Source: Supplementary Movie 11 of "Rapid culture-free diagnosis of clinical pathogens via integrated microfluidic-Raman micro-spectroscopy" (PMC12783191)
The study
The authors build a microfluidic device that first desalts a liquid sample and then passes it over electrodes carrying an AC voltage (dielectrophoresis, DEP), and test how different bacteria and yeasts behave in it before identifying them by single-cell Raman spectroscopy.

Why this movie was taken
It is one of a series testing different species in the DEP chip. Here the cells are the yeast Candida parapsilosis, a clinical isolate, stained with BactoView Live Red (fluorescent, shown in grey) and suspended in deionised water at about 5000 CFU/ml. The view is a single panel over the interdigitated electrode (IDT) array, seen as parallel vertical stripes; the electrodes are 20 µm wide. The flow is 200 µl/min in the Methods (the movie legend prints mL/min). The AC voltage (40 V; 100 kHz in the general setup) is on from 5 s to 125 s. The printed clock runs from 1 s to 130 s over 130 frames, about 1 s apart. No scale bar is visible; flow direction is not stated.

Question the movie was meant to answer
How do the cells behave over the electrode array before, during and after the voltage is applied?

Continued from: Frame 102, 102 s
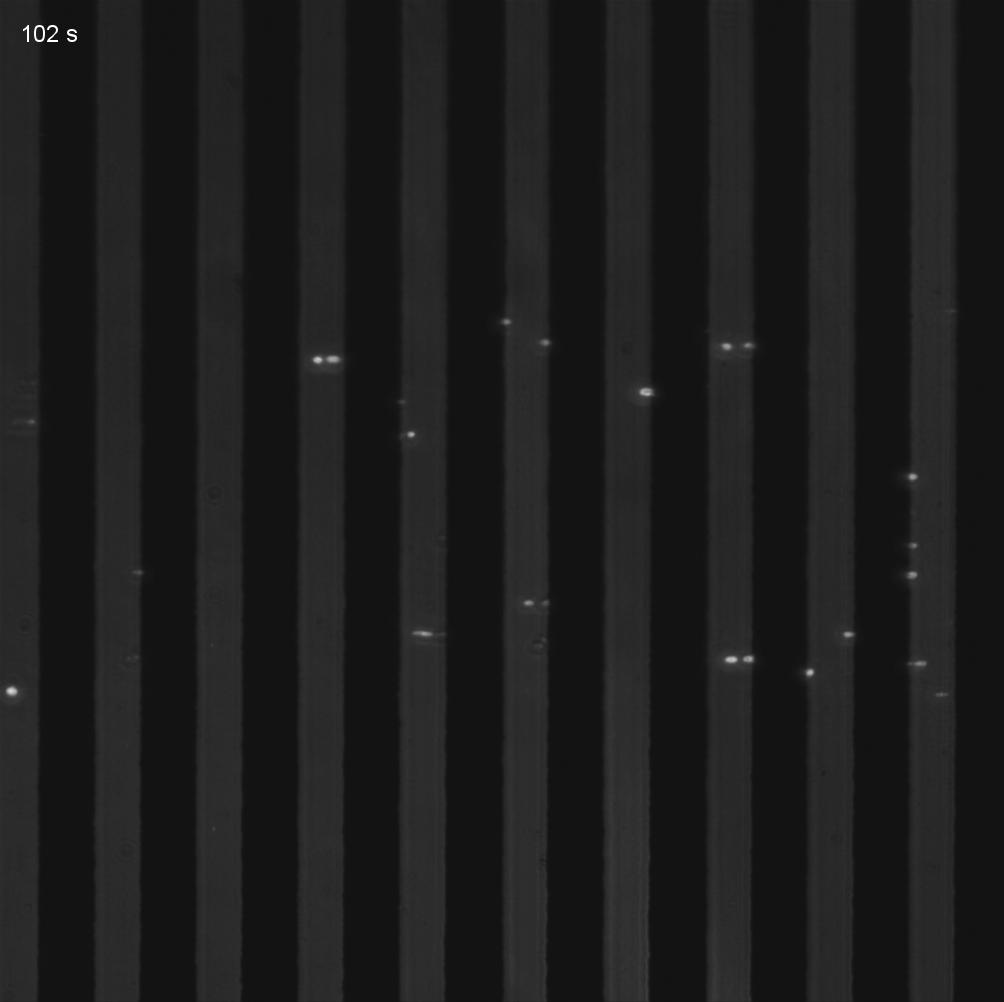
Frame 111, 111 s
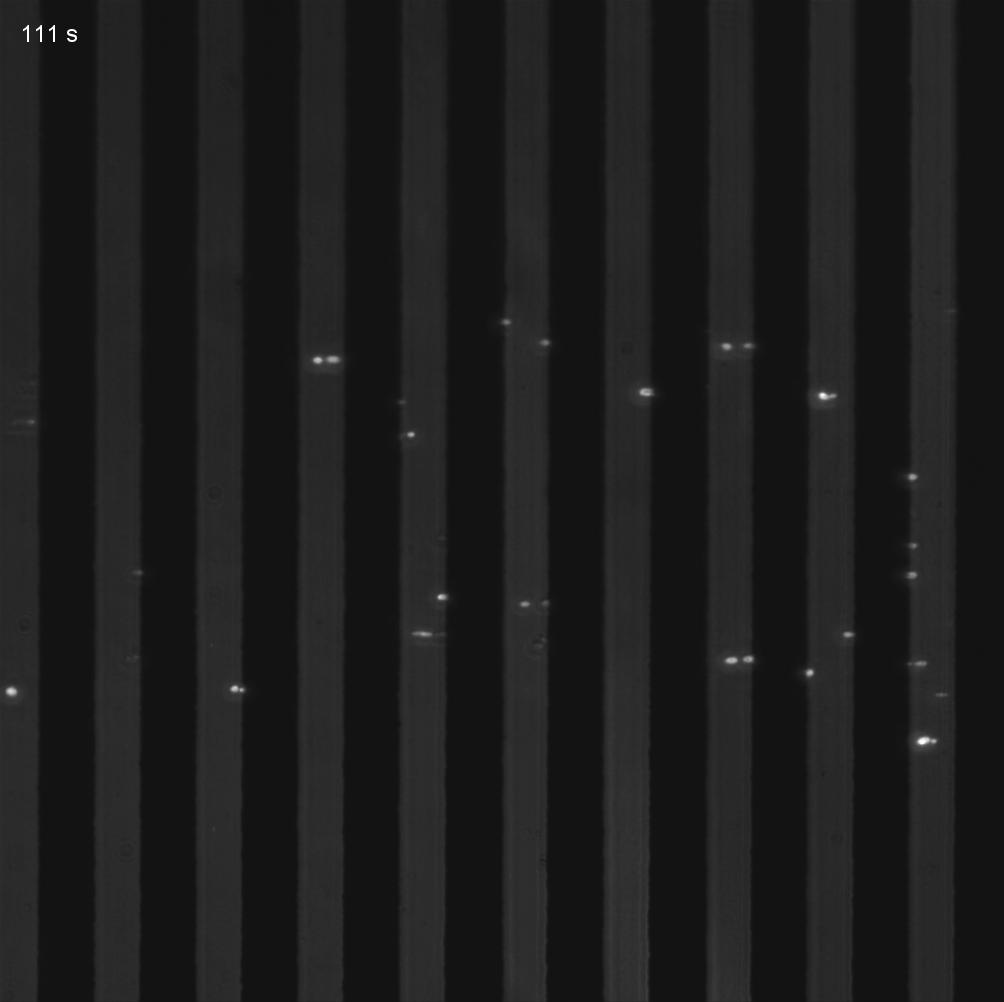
The field is still recruiting Candida cells late in the on-period, so the array is not saturated, and no bright captured cell lets go. Four bright objects join: one at 104 s, one at 106 s, and two very bright ones at 108 s and 111 s, each held through 111 s. The newest outshine most long-held cells, which fits photobleaching of the earlier arrivals.

Three newcomers show a large bright body touching a smaller, dimmer one, aligned across the stripe. They are probably mother cells with buds: an elongated, polarised pair feels a torque that turns it along field lines. All three already look joined when first clearly seen, which favours budding, though pairing between samples remains possible. At the 104 s site a faint, diffuse image is present at 103 s but not at 102 s; it is probably the same object settling in the last moments of that exposure, rather than an earlier particle it joined.

Elsewhere, one cell again creeps inward, away from its faint partner, further weakening pearl-chaining for that pair.

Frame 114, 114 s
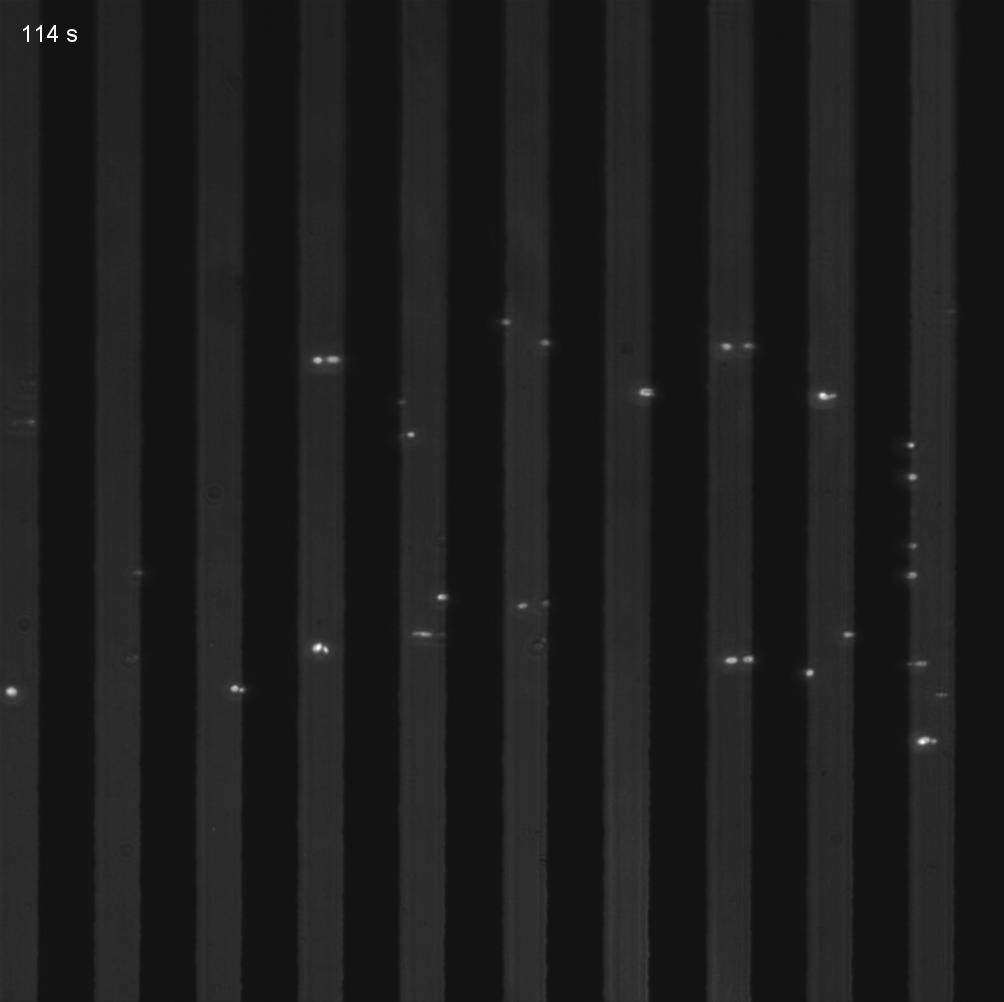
The field is still recruiting Candida cells, but the latest bright capture is not firmly held. A very bright pair appears at 113 s just inside a stripe edge, with a large body, a smaller partner and its axis across the stripe; like the recent newcomers it is probably a mother cell with its bud. By 114 s the pair has moved toward mid-stripe and slightly along it, and its axis has tilted. The aligning torque is probably weaker there, letting drag or surface contact turn the pair.

In that same second, the cell that has been creeping from its faint partner takes a small step the same way along its stripe. As at 71 s, a brief flow disturbance may have nudged weakly held cells.

By 114 s a single cell joins an edge already holding three. Their separate spacing may reflect dipole repulsion between side-by-side cells, or simply chance. No captured cell is lost.

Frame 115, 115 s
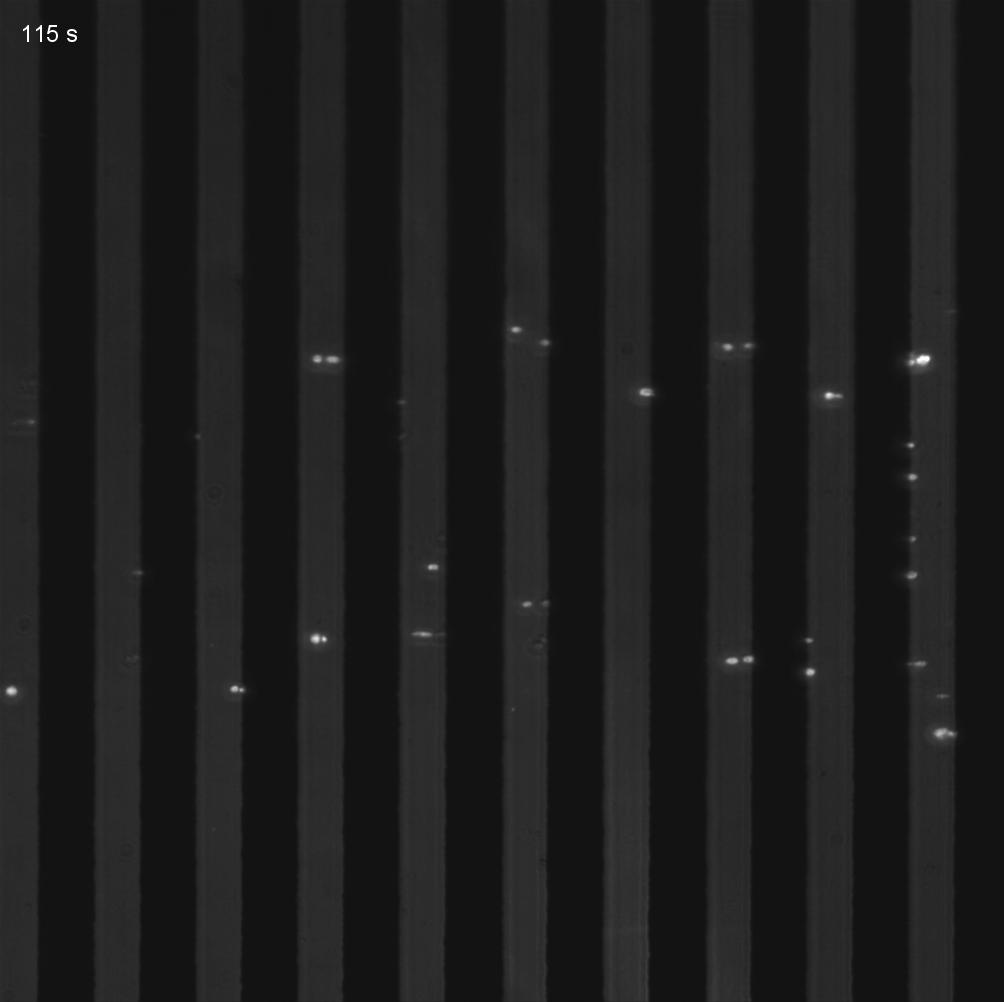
The captured Candida population reshuffles in this second, and not every cell keeps its hold. One cell, the one that had been relayed across the array, leaves its site with the field still on, while the faint spot beside it stays. No new position clearly matches it, so this is probably the first apparent loss of a captured cell, though a longer hop is possible. The first cell caught in the run, steady at its edge since 6 s, is also disturbed: the object there now lies about a quarter of a stripe width away, inward and along the stripe, and is about 60% brighter. A second cell has probably joined or replaced it. Another cell vanishes from one stripe edge and a somewhat dimmer one appears at the opposite edge, near a held cell, possibly the same cell crossing.

The newest pair loses its tilt and lies level across its stripe, as expected if the field's torque realigns a budding pair. The creeping cell now draws back toward its faint partner, partly restoring the case for attraction there. Several cells slip the same way along their stripes, but at least one moves oppositely, so a single uniform flow nudge is insufficient; local fields or eddies probably contribute.

A very bright cluster with a dimmer attached body also appears near an edge, so recruitment continues alongside this loosening.

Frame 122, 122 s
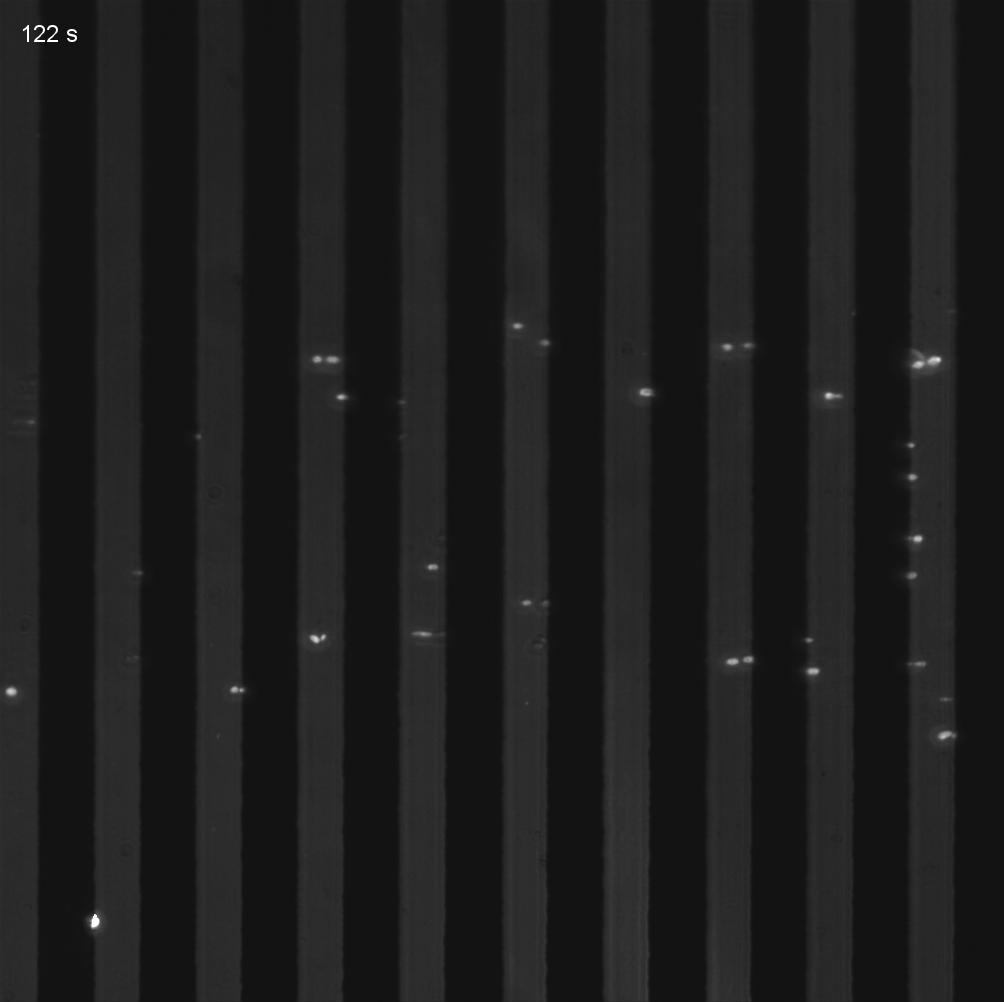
The field keeps recruiting Candida cells just before switch-off, and the array settles after its brief reshuffle, with no bright captured object clearly lost by 122 s. A very bright body arrives at 116 s at an empty stripe edge and stays there. It is elongated along the edge rather than across the stripe, unlike most budding pairs here, so it may be a small clump, or surface contact may outweigh the field's aligning torque.

A single cell also appears at 116 s at another edge; it is nearly twice as bright as the cell lost at 115 s, so it is more likely a fresh capture than that cell moved. At 117 s another bright cell settles on or beside a dimmer held one, and the light there rises about fourfold.

The pair that had realigned becomes V-shaped at 116 s and then holds that form. Two bodies are still seen and their total light does not rise, so no cell was added; the pair has probably bent at its junction, with the two bodies tilting opposite ways. The bright cluster, by contrast, gains nearly half as much light again at 119 s, as it becomes two bright bodies and a fainter elongated one across the stripe. A new arrival has probably joined it, so it is a loosely joined group of cells rather than a single mother and bud.

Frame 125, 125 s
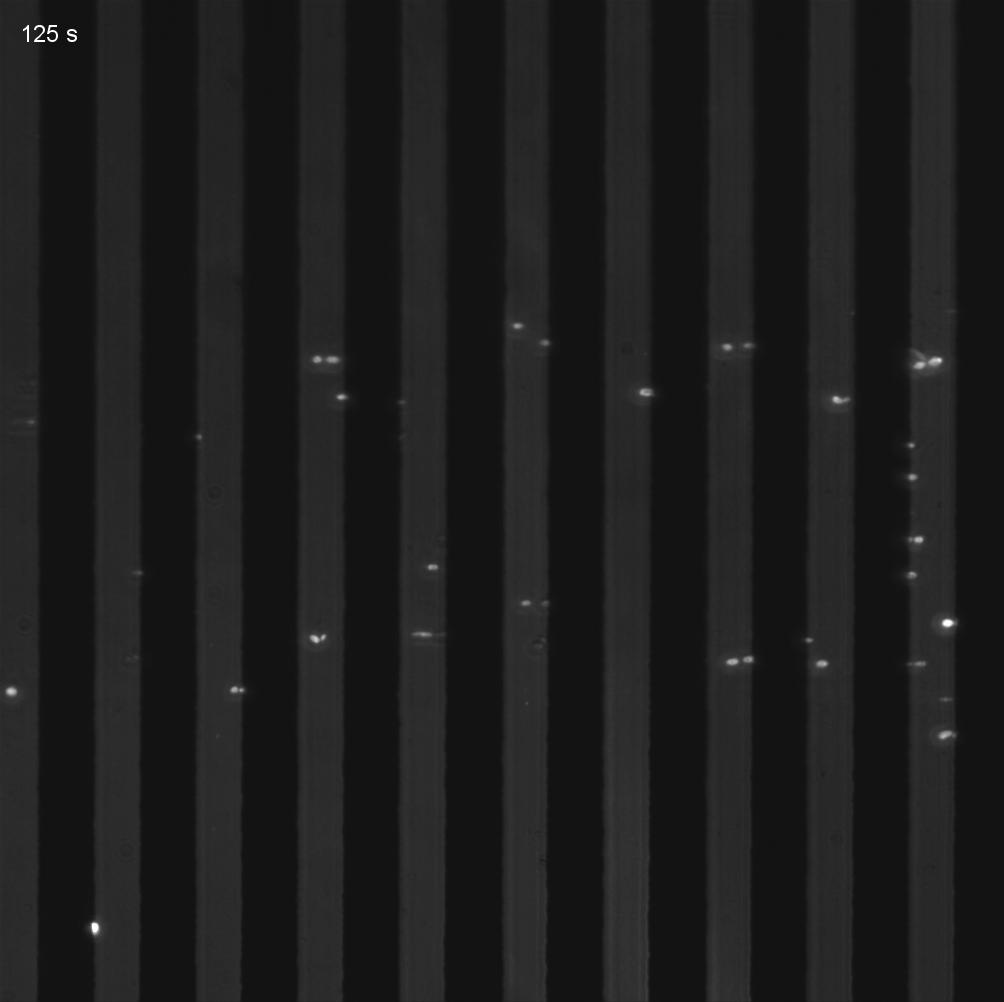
The field holds nearly all captured Candida cells right up to the scheduled switch-off, and at 125 s there is no mass release. This frame falls on the switching time, so it cannot yet test whether cells let go without voltage.

Capture continues to the end: a very bright cell first appears at 125 s at the edge of a stripe already holding many cells. Elsewhere, one cell moves inward and slightly along its stripe by 123 s, then stays. A probable budding pair on the same stripe shifts inward at 124 s and becomes bent, suggesting a flexible junction, tilting or loosely joined cells. The one-second difference, with neighbours fixed, favours local loosening, perhaps by electroosmosis, over a shared flow pulse.

The bright body at the isolated edge shrinks to a faint spot at 123 s, is bright again at 124 s, then slips slightly along the edge. Other cells keep their brightness, so it may have briefly left focus or been lost and replaced; continuous retention there is uncertain.

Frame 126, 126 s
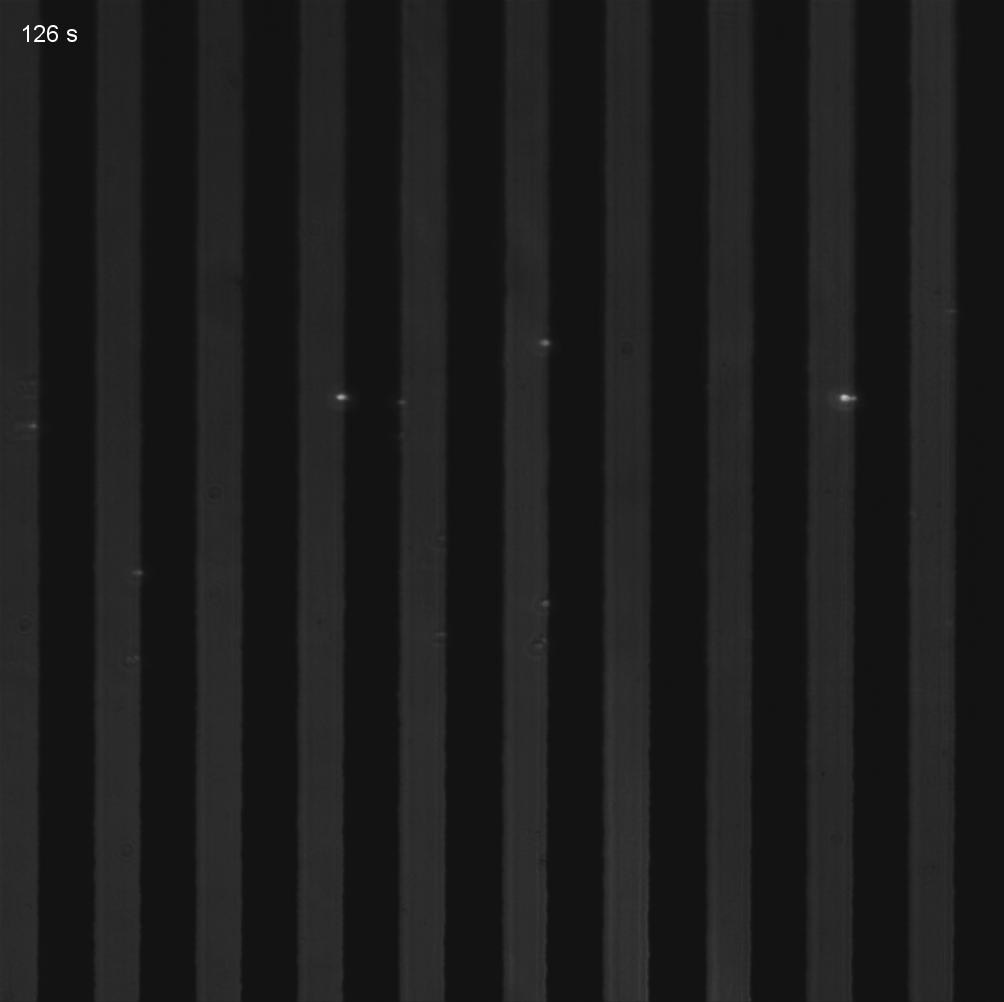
The Candida cells let go almost together once the voltage ends: more than twenty bright cells and pairs held at 125 s have left the array by 126 s. This is the strongest evidence so far that positive dielectrophoresis was holding them. With the field off, polarisation relaxes almost at once, so continuing flow probably sweeps them away between samples.

Cells in mid-stripe leave as readily as those at edges, so my suggestion that wall adhesion helped hold these inward cells now looks unlikely for most. One bright cell left its faint partner behind, consistent with the partner being stuck independently of the field. Another left together with its faint partner, although that spot had sat there since before switch-on, so not every early spot was firmly stuck.

Several faint spots and two single cells stay at edges, probably by surface adhesion. The clear faint spots and one of the two cells match objects present before switch-on, so only the other cell, caught at 116 s, is a residual single capture. A bright budding-type pair caught at 108 s also remains, but has straightened and moved slightly toward its nearer edge, so it may be tethered and pulled by drag. Its hold, and the flow direction, remain uncertain.

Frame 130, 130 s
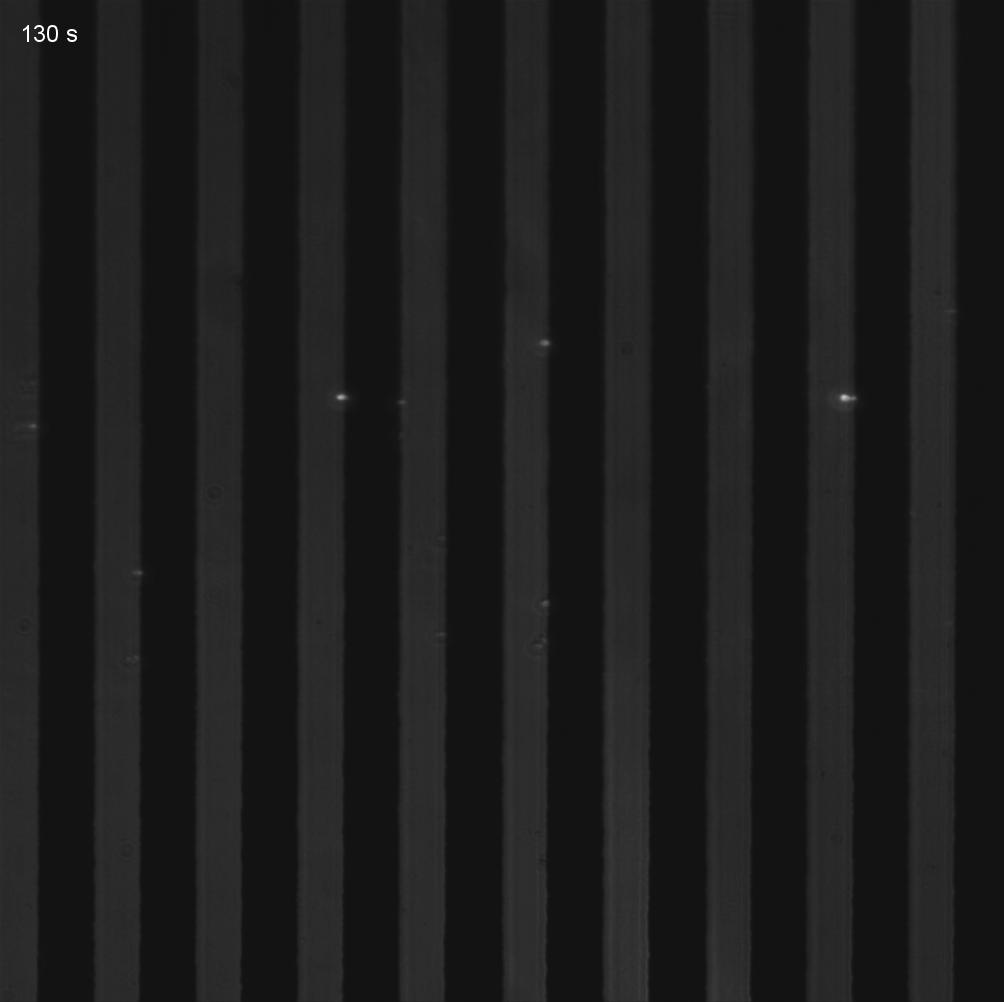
The released Candida cells do not return, and nothing visibly changes from 126 to 130 s: the pair, the two single cells and the faint spots all keep their places. Detachment was therefore essentially finished within about a second of switch-off. Those left are probably held by wall adhesion, since no field remains to trap them.

The budding-type pair stays straight and still, without visible swinging. This weakens my idea of a loose tether; it is more likely stuck firmly, though steady drag could also hold it straight.

No new cell settles on the array, as expected without positive dielectrophoresis. Four seconds is weak evidence, however, because similar lulls occurred with the field on.

Overall, the movie supports largely reversible, field-dependent capture: sparse accumulation, some local hopping, then prompt release. It does not show what fraction of passing yeast was caught, or whether released cells remained viable.

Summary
Intact *Candida parapsilosis* cells polarise in an AC field because the plasma membrane keeps ions inside while the surrounding water conducts poorly. They are then drawn to strong-field electrode edges against flow drag. With the voltage off at 1 s, the array held one bright spot and a few faint ones, most of them stuck throughout. The first lasting capture was in place at 6 s, within about a second of switch-on. Capture then continued in sparse bursts to 125 s without saturating, leaving over twenty bright cells and pairs.

Most held their sites, but some crept inward from either stripe edge, so drag in one direction cannot be the whole cause; electroosmosis is possible, though probably weak at 100 kHz. Others apparently hopped between edges at 70–71, 82–83 and 93–95 s, and several reshuffled at 114–115 s, with one probable loss. Many pairs lay across the stripes, as budding cells or dipole-attracted neighbours would. By 126 s nearly all had left. One pair, two single cells and faint spots then stayed unchanged through 130 s, probably by adhesion.

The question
The movie answers this clearly for capture and release, and partly overall. Before the voltage (1–4 s), no new cell settled. During it (6–125 s), cells accumulated and mostly stayed, as the 66, 102 and 122 s frames show. Afterwards, nearly everything left within about a second (125 to 126 s), and nothing returned by 130 s. Only two bright captured objects remained, because the brightest spot from 1 s accounts for one residual single cell. Thus the field held the cells, consistent with positive dielectrophoresis. Capture efficiency, flow direction and viability are not established. About 2,000 colony-forming units should have entered the chip during the on-period, far more than were held in this view, but where the rest went is not seen. DNA staining does not prove survival, and neither does capture: dead baker's yeast in deionised water was also trapped between 70 kHz and 2.3 MHz (PMC8001765).

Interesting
First, adhesion did not simply grow with time held. The two captured objects left at 130 s arrived only at 108 and 116 s, while cells held for much longer departed. In the companion *Candida albicans* movie, none of about thirty captured cells stayed. Wall chemistry, adhesins or surface defects may differ. Confidence is low with two objects; repeated runs with varied hold times and coated electrodes would test it.

Second, the clear hops run the same way across the stripes, and the outermost stripe on the side they come from holds the most cells. The *C. albicans*, *C. glabrata* and *E. coli* movies show more cells on the same side of the view. This suggests downstream relay and preferential upstream capture. Confidence is moderate; the residual pair moved oppositely after switch-off. Faster imaging with tracer beads and reversed flow would test it.

Third, paired bodies often lie across the stripes, and they seem to form in two ways. The 49 s doublet more than doubled its light, and the 94 s cell landed in line with one already held, so these are probably chained cells. The uneven pairs at 104–113 s already looked joined when first clearly seen, and are probably mothers with buds. Alignment is fairly certain, but the split is less so. A cell-wall stain such as calcofluor, high magnification and unbudded cells would test it.

